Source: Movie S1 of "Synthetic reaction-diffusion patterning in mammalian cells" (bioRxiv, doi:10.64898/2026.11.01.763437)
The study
The authors engineer cultured human cells with circuits in which secreted or contact signals control each other's production, and film confluent monolayers. In Circuit 1, BMP4 signalling acts through a BRE promoter to drive production of BMP4 and Activin; Activin signalling acts through an ARE promoter to drive Smad6, an inhibitor of BMP signalling.

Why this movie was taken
It is the full-field view of Circuit 1 with both arms working (monoclonal line 22J); a separate movie shows the control with Activin signalling blocked. Cells were kept off with Noggin, which was then washed out. The medium contains TMP (stabilises the reporters), Palbociclib (limits division) and set doses of the BMP and Activin pathway inhibitors DMH1 and A83-01. Red: nuclear H2B-mCherry, BRE activity. Green: nuclear H2B-mCitrine, ARE activity. Single merged panel, fixed intensity range per channel. Images every 1.5 h to 60 h; printed clock in hours. Scale bar 500 µm. The parental line (AD-293 or U2OS) is not specified for this movie.

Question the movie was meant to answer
How are the two reporter signals distributed across the cell layer, and how does this change over time?

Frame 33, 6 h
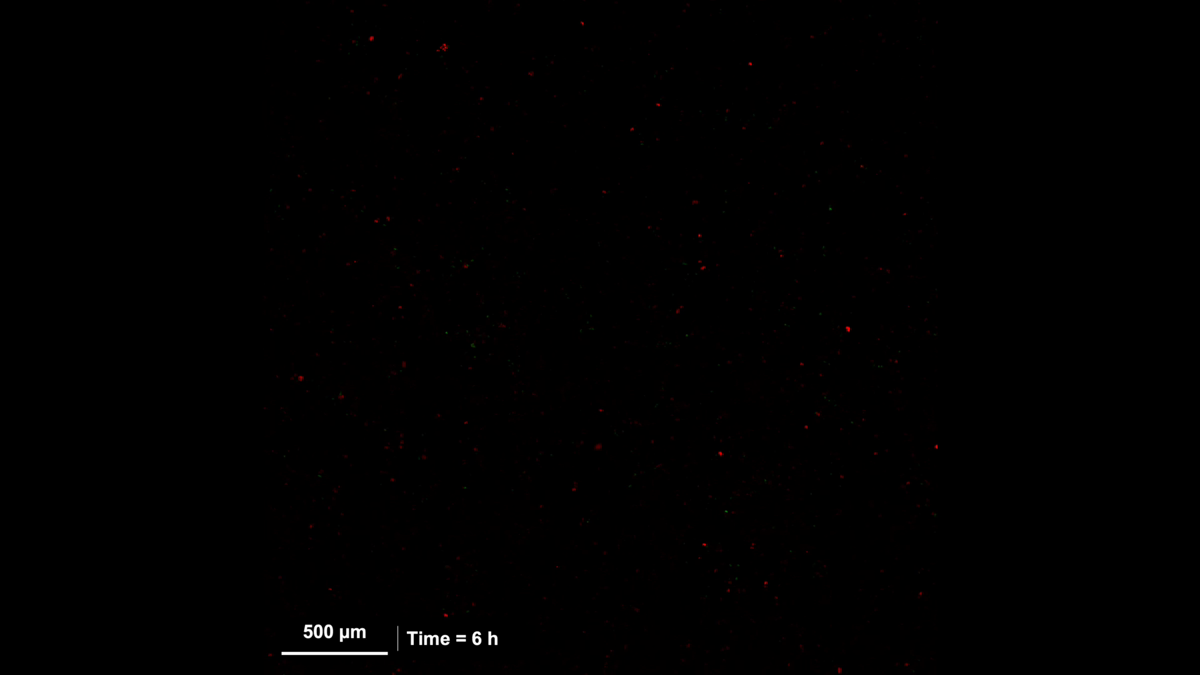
The monolayer is a clone of human cells wired as a possible activator-inhibitor system. From other work, BMP4 acts through Smad1/5/8 to switch on BRE; here that yields more BMP4, a self-amplifying loop, plus Activin. Activin acts through Smad2/3 on ARE to make Smad6, which stays inside the receiving cell and blunts its BMP response. Both ligands are secreted, so each cell's state depends on its neighbours, and the inhibition reaches as far as Activin does. DMH1 and A83-01 tune the two arms, and Palbociclib limits growth, so changes should mostly reflect signalling. The test is whether, after Noggin removal, activity rises evenly, spreads, or breaks up into domains.

At 6 h the circuit is still close to off: at the recorded intensity almost the whole layer is dark, though non-expressing cells would be invisible. Strong brightening reveals scattered BRE-reporting nuclei and fewer, mostly separate, ARE-reporting ones, singly or in small groups, with no large domains. In a clone, such scatter probably reflects noisy expression or leakage past Noggin; some faint specks may be autofluorescent debris. Reporters must be transcribed, translated and matured, so signalling may already be ahead of the fluorescence. Whether these cells seed later activity cannot yet be judged.

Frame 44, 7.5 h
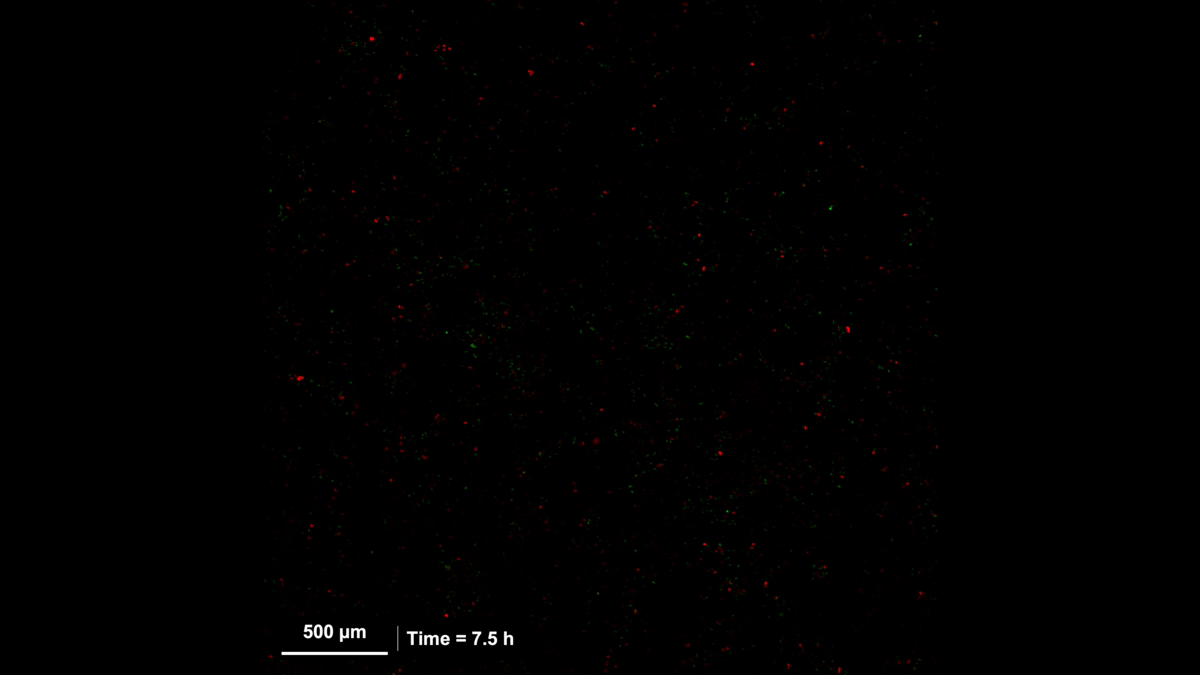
The cells' Activin arm is now becoming detectable: within one 1.5 h imaging step, many more nuclei show the ARE reporter across the whole layer, though still only faintly. BMP signalling rises too. The number of bright BRE nuclei roughly doubles, from about 60 to 120, most of the new ones scattered rather than beside cells already on, so many cells are probably escaping Noggin independently.

The new ARE cells form loose patches with sparser stretches between, several of them around cells already reporting at 6 h. That fits Activin accumulating locally and acting on neighbours, but local cell density or shared threshold-crossing could give the same picture. Most ARE nuclei lack obvious BRE signal, as expected if a secreted ligand acts on cells other than its source.

ARE gaining more cells than BRE does not show that Activin signalling came first. mCitrine often matures faster than mCherry, and the two reporters may differ in detectability; basal Activin or serum TGF-β could also contribute. Smad6 is probably starting to build in ARE-active cells, but BRE activity is still climbing, so nothing yet shows it acting.

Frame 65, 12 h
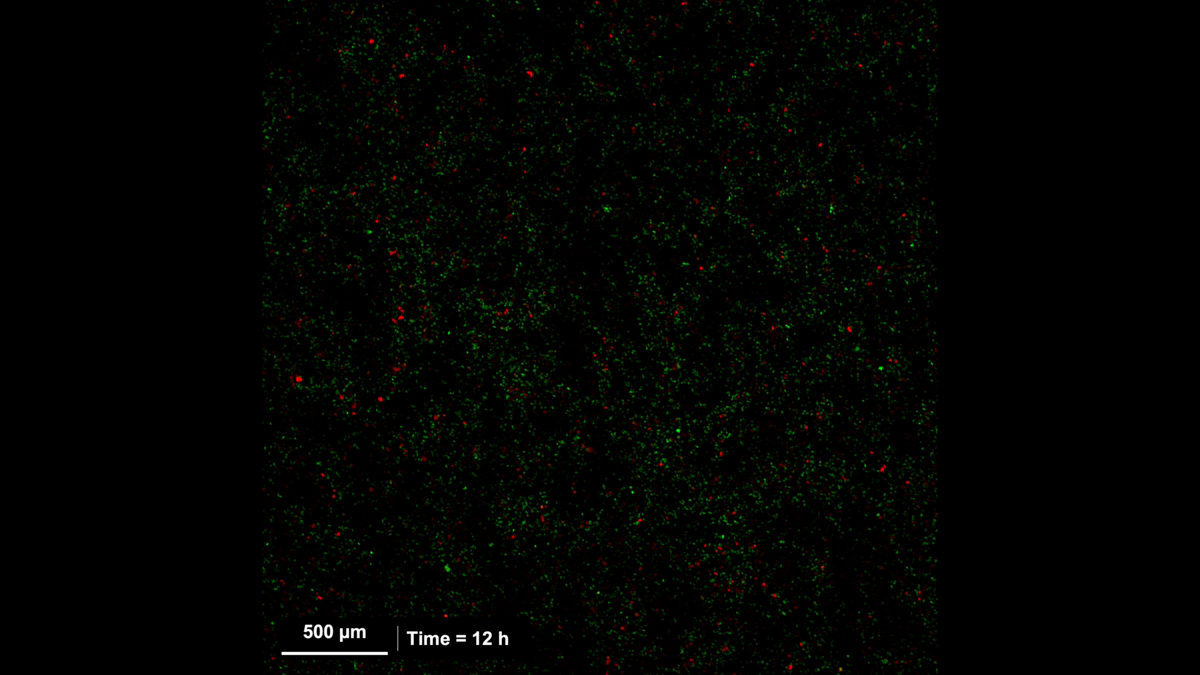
Both arms of the circuit are now switching on, the Activin arm in far more cells. Scattered faint ARE nuclei at 7.5 h have become thousands visible at recorded intensity, with most of the gain after 9 h. The early patches remain among the densest and new responders fill in around them, while gaps a few hundred micrometres across stay sparse. The near-simultaneous rise at many sites argues against one wave from a single source. It fits many local Activin sources plus ligand shared through the medium, though uneven cell density could also set the patches.

Bright BRE nuclei more than double, from about 120 to 300, and total BRE signal nearly triples. The new ones are scattered almost at random relative to older BRE cells, so this is mostly independent activation rather than spread from neighbour to neighbour. A few hundred producers could thus be activating thousands of responders.

There is no sign yet that Smad6 restrains BMP feedback. In the Activin-blocked control, shown at the same intensity range, BRE is much weaker at this age, although that separate culture may simply have started later.

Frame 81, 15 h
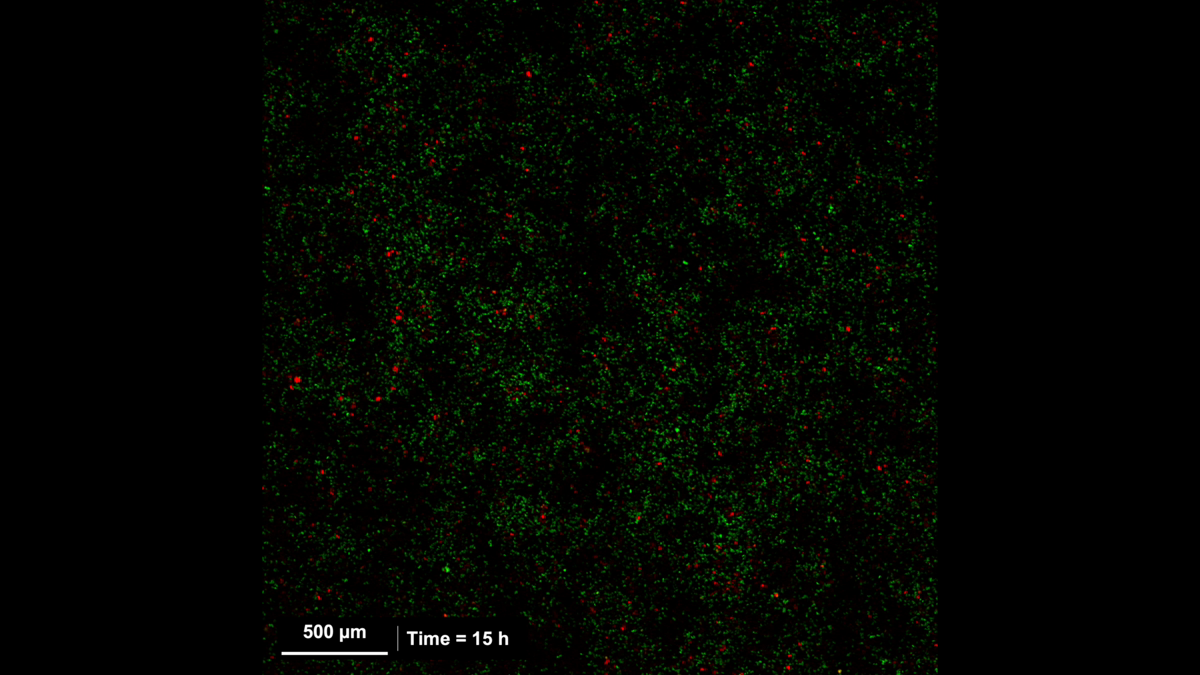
The cells' Activin arm keeps strengthening where it was already established. Over both imaging steps, ARE nuclei brighten and new ones appear between them, so neighbouring patches begin to join into broader, irregular zones while several wide gaps stay sparse. This fits continued Activin exposure from many local sources. Because TMP-stabilised reporter accumulates, however, even a constant Activin level could produce part of the rise.

BMP signalling is also still growing, but in far fewer cells: total BRE signal rises by about 40% while bright BRE nuclei increase by only about a sixth, so much of the gain is in cells already on and in faint ones. A few BRE-positive groups lie in or beside ARE-poor gaps, so those regions are not all empty of cells, and visible BRE activity alone does not predict a strong neighbouring Activin response. Ligand output, cell density or Activin sensitivity may differ.

The smaller number of BRE cells is not evidence of Smad6 restraint at this stage. The Activin-blocked control still has less BRE signal than this layer at 15 h, so slow build-up of the BMP loop, perhaps held back by DMH1, is sufficient.

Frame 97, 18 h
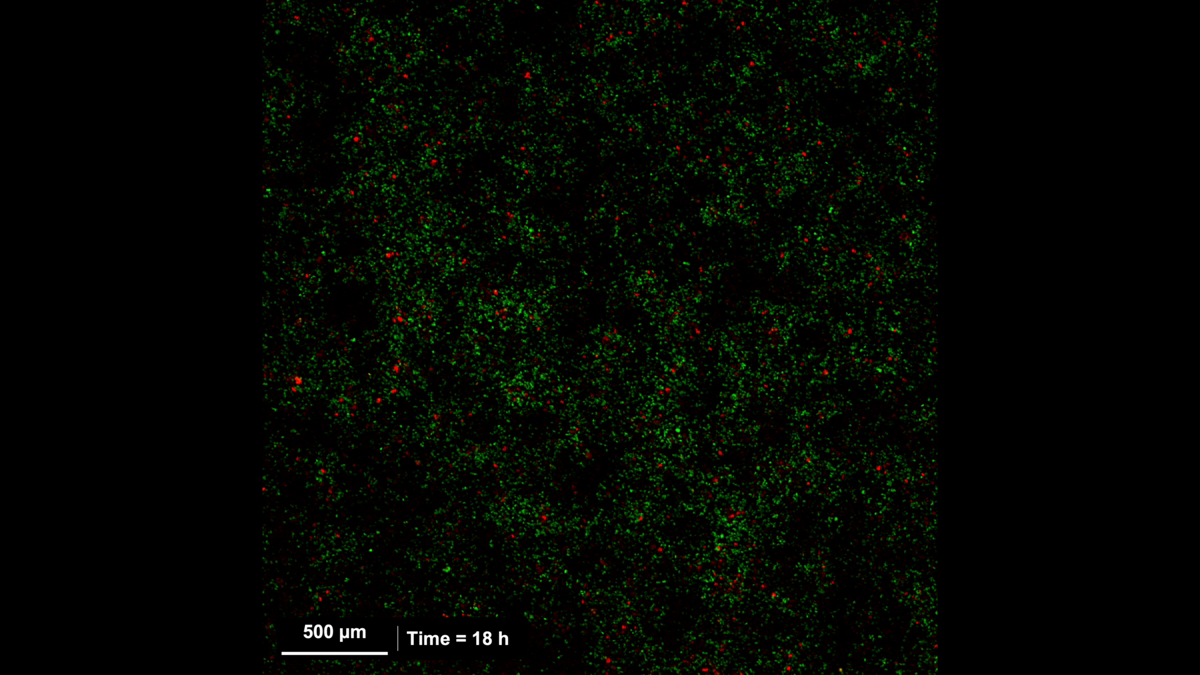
The cells' Activin response is now becoming more uneven rather than simply rising. Established ARE patches hold or brighten modestly, while the stretches between them stay sparse and several look emptier than at 15 h, so the patches stand out more. The joining I described at 15 h has therefore not carried on into an even layer.

This suggests that Activin exposure remains strongest near local sources and that sharing through the medium has not evened it out. Where faint ARE nuclei thin out, falling Activin signalling with some reporter turnover despite TMP is possible, but cells drawing together into denser groups, or small focus changes, could look the same. Without a marker for all nuclei, these cannot be separated.

BRE reporting changes little: most bright nuclei persist, with slight local gains both inside ARE patches and beside gaps. BMP feedback is therefore still not visibly running away, which fits Smad6 restraint but equally a loop held weak by DMH1.

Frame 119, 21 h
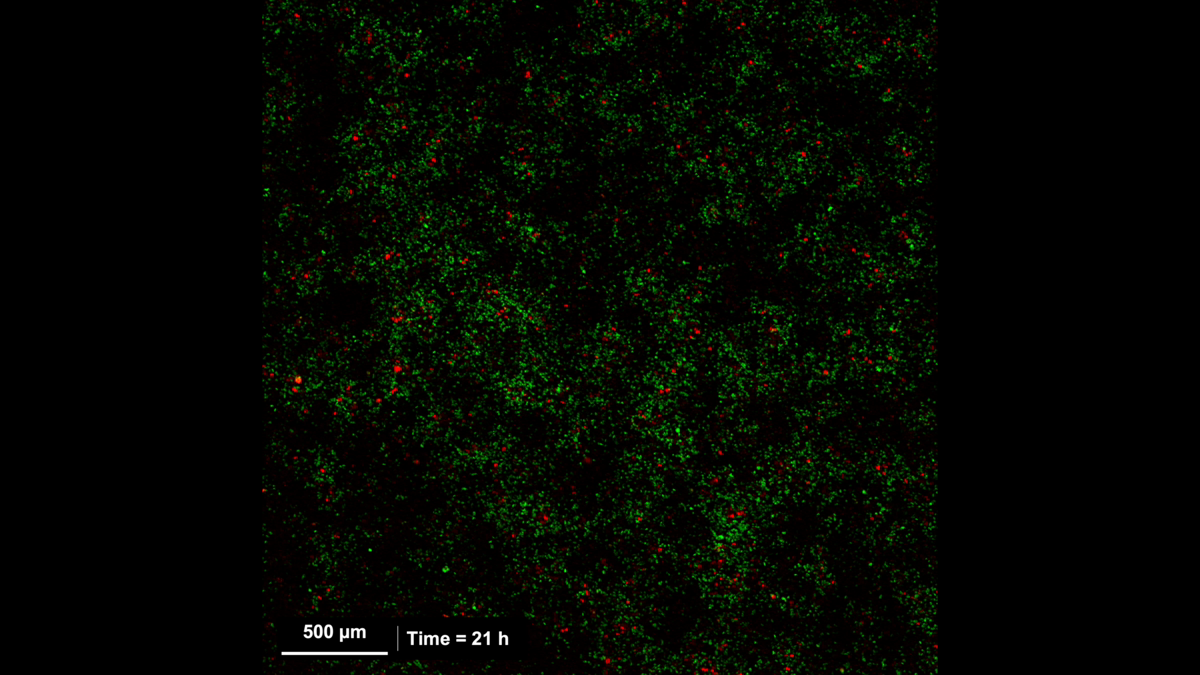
The cells are settling into a coarse mosaic, with ARE-active patches separated by gaps a few hundred micrometres wide. Over both imaging steps the established patches persist and some tighten or brighten, while intervening stretches thin further. The unevenness noted at 18 h is therefore continuing rather than being a one-frame fluctuation. Local Activin supply is probably maintaining the patches, but cells crowding together could also sharpen them, because nuclei without reporter remain invisible.

BRE reporting now gains modestly in small groups, with several faint or newly brighter nuclei near existing BRE cells, often inside ARE patches. Such clustering is what short-range BMP4 feedback would produce, with Activin made by the same cells keeping ARE high around them. Movement or shared cell state remains possible.

BRE cells gain signal within ARE-rich areas, so any Smad6 there does not block BMP responses in every cell. It may still keep these groups from expanding, but only comparison with the Activin-blocked control could show that.

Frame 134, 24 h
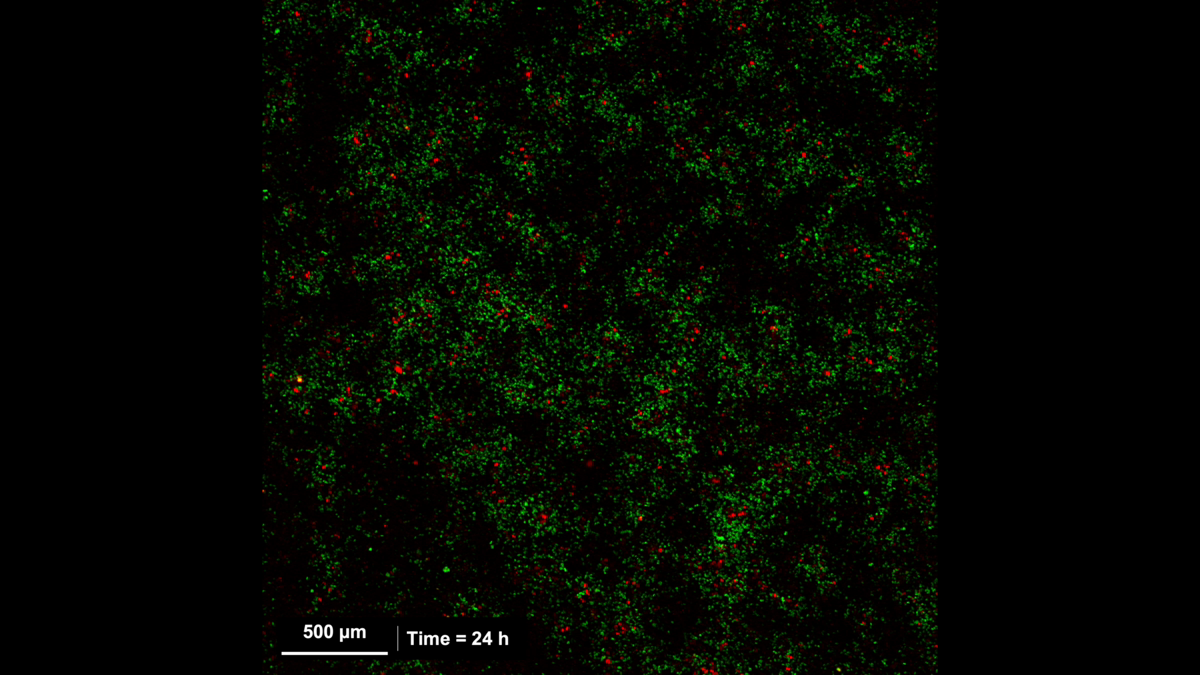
The cells are resolving into discrete signalling neighbourhoods: small BRE-active groups, each set within a patch of ARE-active cells roughly 200 µm or more across. Over both imaging steps several of these groups gain modestly, and their ARE patches hold while faint ARE nuclei between them thin further. This arrangement fits BMP4 feedback confined to the core, with Activin from those cells acting farther out. Smad6 made in the surrounding cells would then help stop BRE activity from spreading, but the movie does not show that inhibition directly.

The bright BRE nuclei barely shift relative to one another, which weakens large-scale crowding, an alternative I raised at 18 and 21 h, though local rearrangement remains possible. The gaps are therefore probably losing Activin response, with reporter turnover or dilution outpacing synthesis despite TMP.

The match is still imperfect: some isolated BRE nuclei lack an obvious ARE patch, so single cells may secrete too little Activin to sustain one.

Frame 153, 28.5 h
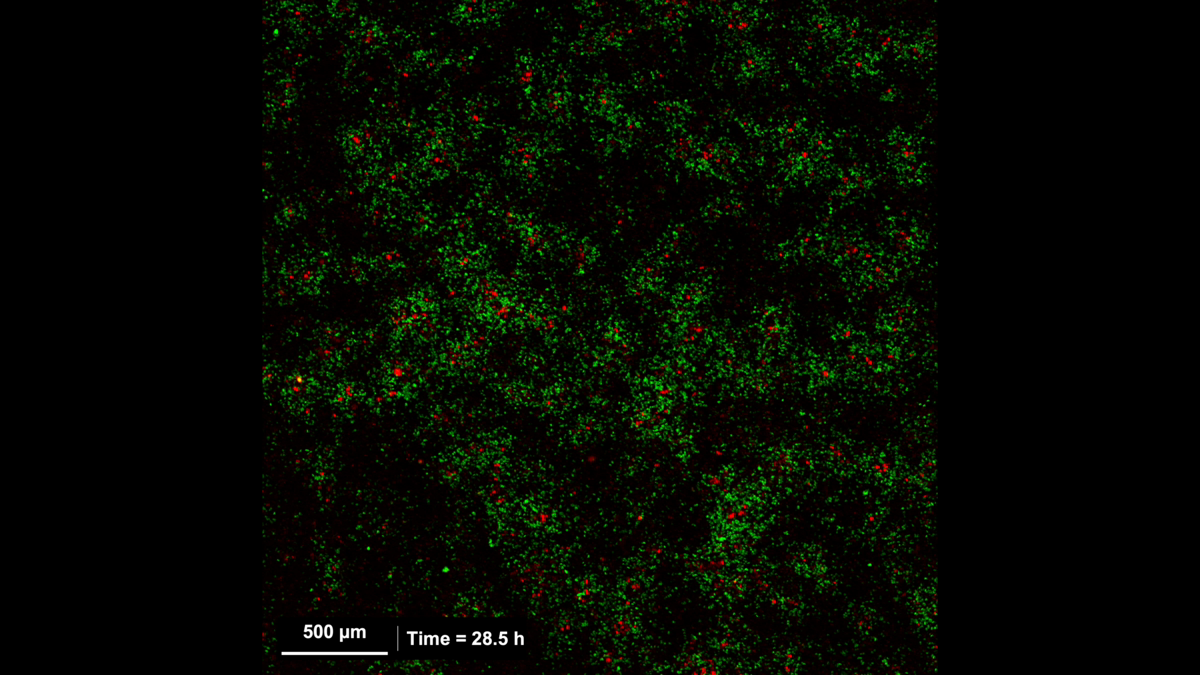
The layer is now sorting its Activin-responsive patches by whether they hold BMP-active producers. Gradually over three imaging steps, ARE patches around BRE groups hold or brighten, and several of those groups gain BRE-reporting nuclei. A few ARE areas with little bright BRE, including one near the middle of the layer, thin out, and the gaps darken further. Early ARE activity was therefore not enough to keep a patch going. Probably each patch needs continuing Activin from its BRE cells, and the ligand is lost or diluted before it can sustain ARE in distant gaps.

The fading also shows that reporter in those areas is not held indefinitely by TMP, although cell loss or local focus drift could contribute.

BRE gains remain mostly inside existing cores rather than spreading through the surrounding ARE cells. That fits local BMP4 self-activation with Smad6 restraint around it, but short BMP4 range or DMH1 could confine it too. The sites are largely inherited from earlier patches, so the circuit appears to be refining early differences.

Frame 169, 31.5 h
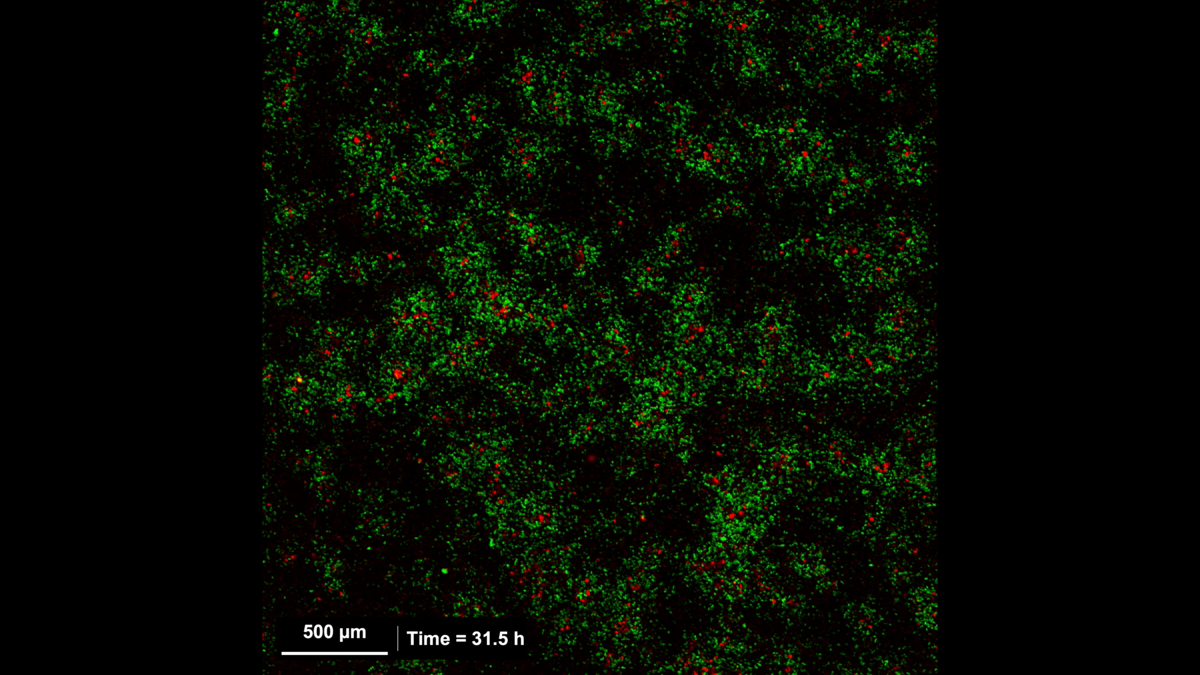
The circuit is mostly consolidating the mosaic it already has, with BMP feedback growing slowly inside existing cores. Across both imaging steps, most BRE groups and their surrounding ARE patches stay in place. Several ARE patches brighten modestly, and a few cores gain BRE signal, including a small elongated group near the centre of the layer. A neighbouring ARE area with few bright BRE cells keeps thinning, which supports the idea that ARE needs nearby Activin producers.

A small BRE group also becomes visible by 30 h in the ARE-poor lower-left region and persists at 31.5 h. New BMP activity can therefore still arise outside the main patches, perhaps because little Activin there means little Smad6. Cell movement or delayed reporter detection could also explain it, and it has no clear ARE patch yet.

A few isolated BRE nuclei dim, suggesting that single cells may not sustain feedback, although small focus changes could contribute. Whether the new group recruits ARE neighbours will test the producer model.

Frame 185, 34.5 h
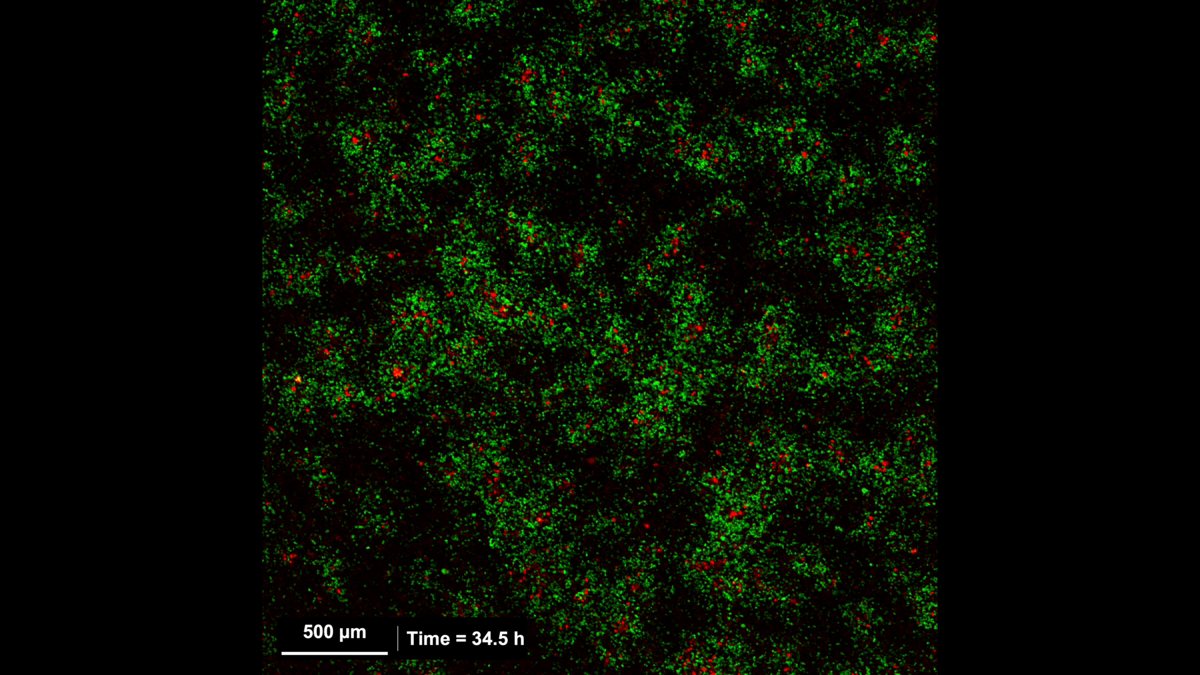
The circuit's Activin response is now rising almost everywhere, while BMP activity stays in its existing neighbourhoods. Over both imaging steps ARE reporting climbs by about a fifth across the layer, and even the sparsest gaps, which had been fading, stop losing signal and begin a small gain. Most BRE cores stay in place and several brighten, with three quarters of the newly bright BRE nuclei within about 50 µm of one already on. Toward the right edge, two neighbouring BRE groups now share a broader ARE patch, probably because their Activin fields overlap. A few ARE areas with little BRE, including the one beside the elongated core, still thin, so being next to a core does not guarantee a sustained response.

By 33 h a faint BRE cluster appears in the sparse lower-central region, near an established column of BRE cells, and it persists at 34.5 h. BMP4 reaching cells with little Smad6 could explain this, as could independent activation.

The lower-left BRE group has no dense ARE patch yet, but ARE signal within about 150 µm of it nearly doubles, faster than in the layer as a whole. That is early support for the producer model.

